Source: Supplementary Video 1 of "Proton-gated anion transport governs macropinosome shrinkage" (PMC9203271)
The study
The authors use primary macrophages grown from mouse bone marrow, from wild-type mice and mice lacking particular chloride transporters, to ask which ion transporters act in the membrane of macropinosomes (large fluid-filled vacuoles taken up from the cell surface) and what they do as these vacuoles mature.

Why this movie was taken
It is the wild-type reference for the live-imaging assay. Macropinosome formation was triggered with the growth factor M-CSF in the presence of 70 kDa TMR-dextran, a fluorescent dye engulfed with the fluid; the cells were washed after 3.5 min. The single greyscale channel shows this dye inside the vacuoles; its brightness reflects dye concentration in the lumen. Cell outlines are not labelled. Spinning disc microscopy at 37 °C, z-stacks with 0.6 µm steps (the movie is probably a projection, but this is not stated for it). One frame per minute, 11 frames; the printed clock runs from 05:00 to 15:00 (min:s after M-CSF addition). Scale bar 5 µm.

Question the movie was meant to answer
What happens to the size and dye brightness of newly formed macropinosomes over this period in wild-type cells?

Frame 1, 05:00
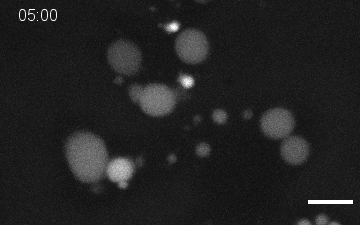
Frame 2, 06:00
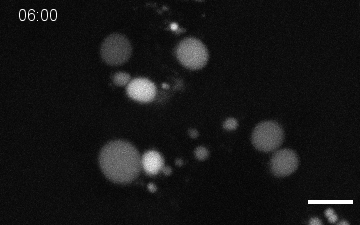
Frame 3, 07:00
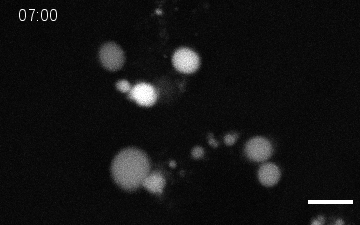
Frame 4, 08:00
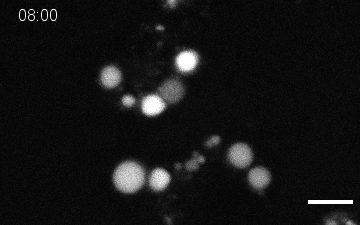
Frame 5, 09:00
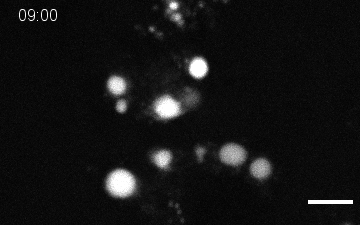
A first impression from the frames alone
Each macropinosome waits a different time, then concentrates its dye within about 1-2 minutes, like a switch. Seen: the central vacuole shrinks and brightens between 05:00 and 06:00. The upper vacuoles follow mainly at 07:00-08:00. The largest stays dim to 07:00, then reaches near saturation by 09:00. The vacuole touching the largest was already bright at 05:00. All should have closed within the 3.5 min dye pulse, and neighbours only a fraction of a micrometre apart differ by minutes. The background implies steady ion export, which would give smooth curves set by surface-to-volume ratio. Inference: export may be turned on in each vacuole by a discrete maturation step, such as a lipid switch, Rab switch or transporter delivery, and not by a signal shared through the cytoplasm. Differences in closure time could explain part of the spread but not an accelerating curve in the largest.

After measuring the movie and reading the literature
Vacuoles shrink out of step, but not switch-like
In one movie, six measurable fluid-filled vacuoles did not all shrink fastest in the same minute, but four of the six did, and none showed the clear wait-then-jump that an on/off switch would predict.

The decisive test, lining each vacuole up with the moment it closed, cannot be done: filming starts after closure and no maturation marker is present. Cause is therefore untested, and what follows is about timing in six vacuoles of one movie.

After M-CSF, macrophages gulp fluid into vacuoles that then lose salt and water, concentrating a trapped dye. The first reader saw each vacuole wait and then concentrate abruptly, and proposed a discrete maturation switch.

The stagger is there: the six measurable vacuoles peak in three different minutes (central at 5-6 min, largest at 7-8 min). But four of six peak in the same minute, so timers are not clearly independent. Radius gives the same minute in five, and resolves a tie in the sixth.

The switch is not supported. An onset delay beats the best smooth model in none of six vacuoles. The largest is already losing nearly a fifth of its volume per minute during its 'wait', and its plateau is clipping. Of four vacuoles given the power test, none approached the gain of a simulated fast switch, although the largest did beat a plain exponential; slower switches were not simulated. Steady radius loss already makes brightness accelerate, predicting 83, 103, 132, 174, 239 against 83, 88, 114, 181, then clipping.

One time shift per vacuole removes 64% of the variance, and the shifts fit inside the dye pulse. Several measurements go against that simple account. Individual rates fit better still, and parameter-counted comparison does not settle it. The largest vacuole, no dimmer than most neighbours at 05:00, barely brightens in the next minute while they gain several times more, too large a gap for its size alone. The short upper-left track also fits better with a delay.

In Video 2, one of two vacuoles holds its dye steady for a minute and then rises evenly, while the other concentrates at once. TMEM206-GFP rises on both, so it does not track the delay; early radii disagree, leaving that hold on dye alone. Three of seven knockout vacuoles could be followed: slow, one unevenly.

The figures opened plot smooth means; Extended Data Fig. 5, the same assay in other genotypes, was not opened. The paper offers a graded gate, acidification opening the chloride channel. A lag before shrinkage and timed lipid arrival are published in Dictyostelium.

Verdict: staggered onset seen; switch-like kinetics not supported but a gate faster than one minute not excluded.

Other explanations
1. Discrete per-vacuole switch (lipid, Rab or transporter delivery), about 15%; untestable directly here. For: the largest vacuole's slow first minute compared with equally bright neighbours; delay residuals in the upper left; in Video 2, 1 large vacuole's TMEM206-GFP rim rises from 63 to 159 above outside over 05:00-07:00, around dye onset. Against: 0 of 6 prefer delay to the best smooth model; gains below simulated fast switches; the small Video 2 vacuole's rim also rises (85 to 125) with no dye lag; the large rim's area-normalised peak is only 1.49x and its 05:00 edge fit is poor; TMEM206 is on the rim at 05:00; overexpression does not significantly speed shrinkage; an uneven rise also occurs in 1 knockout vacuole.
2. Imaging and display only, about 12%. For: clipping; the dip in the touching vacuole; a disc appearing at 08:00. Against: radius and unclipped dye agree on timing in 5 of 6, with one tie.
3. Fusion, budding or dye loss, about 8%. For: I times V falls from about 5200 to 3600 in the largest before clipping, and falls in most others. Against: bleaching, blur and projection do the same; fusion should enlarge.
4. Shared cytoplasmic signal, about 5%. For: 4 of 6 peak in the same minute. Against: 2 of 6 do not; one pulse alone gives partial synchrony.

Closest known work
Nearest: PMC9203271 (source, opened). Same assay and graded proton gate; averages only. Left as new: onset spread among 6 vacuoles of its own example movie, no mechanism.
PMC10309190 (opened at passages): Dictyostelium vacuoles gain PI(3,5)P2 about 2-3 min after engulfment, and macropinosomes transiently enlarge before shrinking. Same pre-shrinkage lag; different organism, averaged sizes.
PMC9630563 (review, opened at passages): PI(3,5)P2 may activate TPC sodium channels in macropinosome shrinkage, citing Freeman et al. 2020, which was not opened. Same gate idea; no single-vacuole timing in the passages read.
PMC2726762 (opened, only the abstract passage returned): staggered Rab5, Rab21 and Rab7 arrival on RAW264 macropinosomes; no ion flux there.
PMC9876566 (opened at passages): PI(4,5)P2 inhibits PAC/TMEM206; physiological role left open.
PMC11381013 (opened at passages): review listing lipid regulation of TPC1 and PAC; no timing seen.

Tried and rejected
Onset-delay models: 0 of 6 preferred to the best smooth model. Simulated switches: full power against the exponential null, at one fast rate only. I times V: not conserved, so dye is only an approximate concentration. Clipped-frame ellipse radii biased low; half-maximum radii used. Automatic Video 2 radii (2.35-2.81 µm) rejected for green bleed into red; later mask radii (2.07, 2.08, 2.09) and sector fits (2.22, 2.03, 1.95) disagree on whether the large vacuole shrinks at 05:00-06:00, so its hold rests on dye only. Knockout tracks a, b, d and f lost or swapped. The touching vacuole was excluded from the alignment.

